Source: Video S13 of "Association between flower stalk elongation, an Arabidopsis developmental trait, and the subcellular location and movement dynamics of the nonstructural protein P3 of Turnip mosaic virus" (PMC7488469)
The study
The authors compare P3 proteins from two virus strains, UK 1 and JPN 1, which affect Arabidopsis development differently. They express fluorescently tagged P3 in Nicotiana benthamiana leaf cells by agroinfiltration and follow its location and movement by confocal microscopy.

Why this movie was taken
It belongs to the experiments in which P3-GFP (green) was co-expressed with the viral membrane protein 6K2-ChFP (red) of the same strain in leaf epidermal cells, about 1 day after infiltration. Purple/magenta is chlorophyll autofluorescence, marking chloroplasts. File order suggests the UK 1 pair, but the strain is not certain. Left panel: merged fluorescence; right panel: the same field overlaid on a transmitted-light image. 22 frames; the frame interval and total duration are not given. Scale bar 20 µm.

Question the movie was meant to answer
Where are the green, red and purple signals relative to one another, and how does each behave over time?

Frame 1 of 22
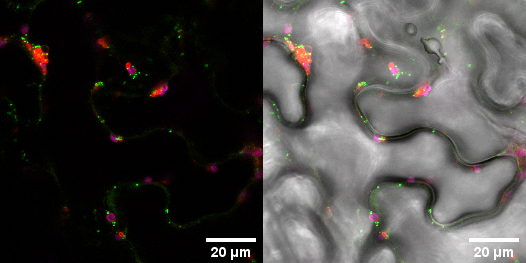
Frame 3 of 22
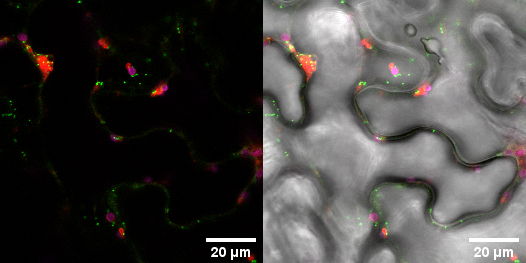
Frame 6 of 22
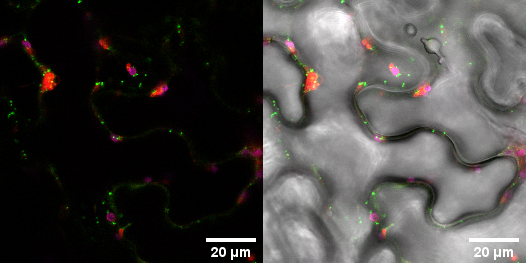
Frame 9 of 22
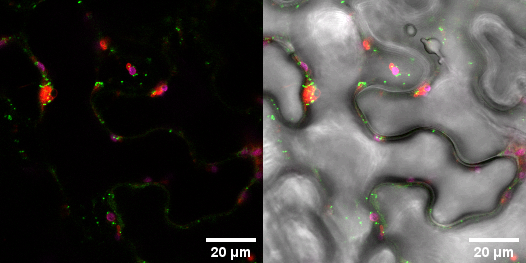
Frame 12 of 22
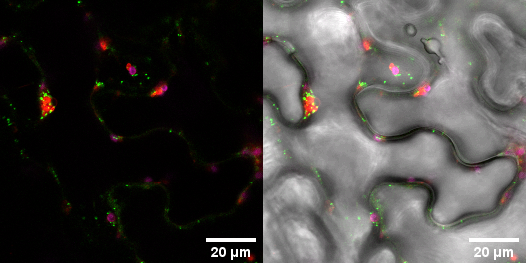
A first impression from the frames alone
The 6K2 cluster appears to gain P3 bodies as it travels, as if sweeping them up. Frames: in frames 3-6 the cluster body carries a few small spots that overlap 6K2. By frames 9-15 it carries many larger, brighter P3 puncta, some like short rods, while the strand behind it holds mostly haze in frames 10-13. The notes describe P3 changing place around the cluster but not a net gain. The gain builds up as the cluster slows (slowest around frames 9-10). Inference: a bulky, slow 6K2 mass may intercept faster P3 bodies, so encounters would rise through traffic geometry without any specific targeting signal. Specific capture by 6K2 membrane is the main alternative. Rotation that brings a P3-rich face into the optical section could look the same.

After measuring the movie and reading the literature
P3 spots bunch up; no net gain shown
One moving clump of viral membrane looks as if it collects viral P3 spots, but the total P3 in the clump and its trailing strand hardly changes, so spots already travelling together, or a shift of the thin optical slice, explain it at least as well as sweeping.

First, what cannot be settled: this is one cluster in one optical plane, so total P3 per cluster volume is unknown, and no inert bulky cargo was available for comparison. The apparent gain is seen in 1 of 1 travelling cluster here and in 0 of 1 in the sister movie S14.

Potyvirus 6K2 reshapes membrane and gathers chloroplasts; the source paper reports that UK 1 P3 travels with these clumps towards the nucleus. The first reader proposed that a slow, bulky 6K2 clump sweeps up P3 bodies on the way.

Part of the picture is real. P3-GFP on the cluster climbs 1.43x from frames 3-6 to frames 12-13, and green/red from 0.23 to 0.40. Two stationary 6K2 groups vary less, a third faint one more. Red falls meanwhile, so simple refocusing or bleed-through is unlikely. But separable spots do not increase (an insensitive count), the baseline is the low point of the track, and frame 15 is only 1.04x frame 1.

The green seems mostly redistributed. A tail of P3 spots and a chloroplast already follows at frame 1. From frame 5 to 13 the cluster gains 6.4k units while the whole visible train gains 0.5k; the cluster's share rises from 0.57 to 0.86, and the gap to the chloroplast shrinks as the cluster brightens, rho -0.72. Bunching fits, but evidence also cuts against it as the sole cause: frame-to-frame changes do not match (p 0.48), some rise occurs with the gap unchanged, and the front half supplies 4.0k of the gain. Movement within the cluster or a shift of the section must add to it. I withdraw my earlier idea that the train stretches with speed; it was not significant. After frame 14 red and green fade together.

Sweeping is weakened, not excluded. Gain is unrelated to speed (rho -0.05). Of two spots ahead, the brighter stays in place and the fainter is gone afterwards; the former may lie at the wall or in another cell.

In S14 the ratio stays flat or falls, and green varies five-fold with red as the section changes. JPN 1 movies offer no travelling cluster.

Figures 8, S7, S8 and S9 are static. Clumping of 6K2 and chloroplasts by actomyosin is known, as are indirect organelle effects. Verdict: a transient local rise is seen; its cause is untested, and net capture is not shown.

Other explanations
These overlap and are not exclusive.
(1) Section change or rotation as the largest single cause, about 45%. For: S14 green swings 5-fold with focus (r = 0.95), and green and red fall together after frame 14 here (r = 0.79). Against: red and green move oppositely over frames 3-13 (r = -0.90); the ring-shaped vesicle stays on the right flank over frames 5-12, so in-plane rotation is small; a turn about the travel axis is not excluded.
(2) Passive sweeping of bodies on the route, 15%. For: green ahead falls from 3.3k to 1.2k, partly because less strand remains; of two green spots ahead of the cluster that can be told apart from its own nose, the fainter (y 99, x 40) is absent after it passes, so 1 of 2 could have been taken or simply moved. Against: the brighter (y 85, x 40) stays in place, median 90 before and 102 after, though it may lie at the wall or in the next cell and frames 8-9 are contaminated by cluster puncta. Speed does not predict gain.
(3) Specific capture by 6K2 membrane in transit, 10-15%. Compatible with the paper's 'dragged by 6K2'; not separable from co-transport here.
(4) Saturation, bleed-through, bleaching or gain, under 5%: green elsewhere is steady at 5.5-5.7 through frame 18.

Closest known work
Nearest: PMC7488469 (source, opened): same co-travel of UK 1 P3, 6K2 and chloroplasts. Left as new: only a transient rise of visible P3 on one cluster, in one plane, with the visible total of the train nearly flat.
PMC3656112 (passages read): TuMV 6K2 vesicles coalesce at chloroplasts and clump them, needing actomyosin; does not follow P3 in transit. 
PMC13680970 (passages read): organelles can affect each other's movement indirectly in N. benthamiana epidermis; no virus protein. 
PMC3885808 (abstract only): motile 6K2 vesicles; no P3 there. 
PMC11481689 (passages read, reference list) cites Cui et al. 2017, Virology 510, P3 targeting to the replication complex; not found by search, not read.

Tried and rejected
Puncta count as the main test: insensitive. Segmented-mask totals: the mask shrinks from 430 to about 300 px, so fixed disks were used. Speed-dependent gain: none. Elastic stretch with speed: not significant. Gap change vs green change, frame to frame: not significant. Focus from green autocorrelation: no clear trend. Simple focus drift: red goes the other way. JPN 1 as travelling control: no comparable cluster.

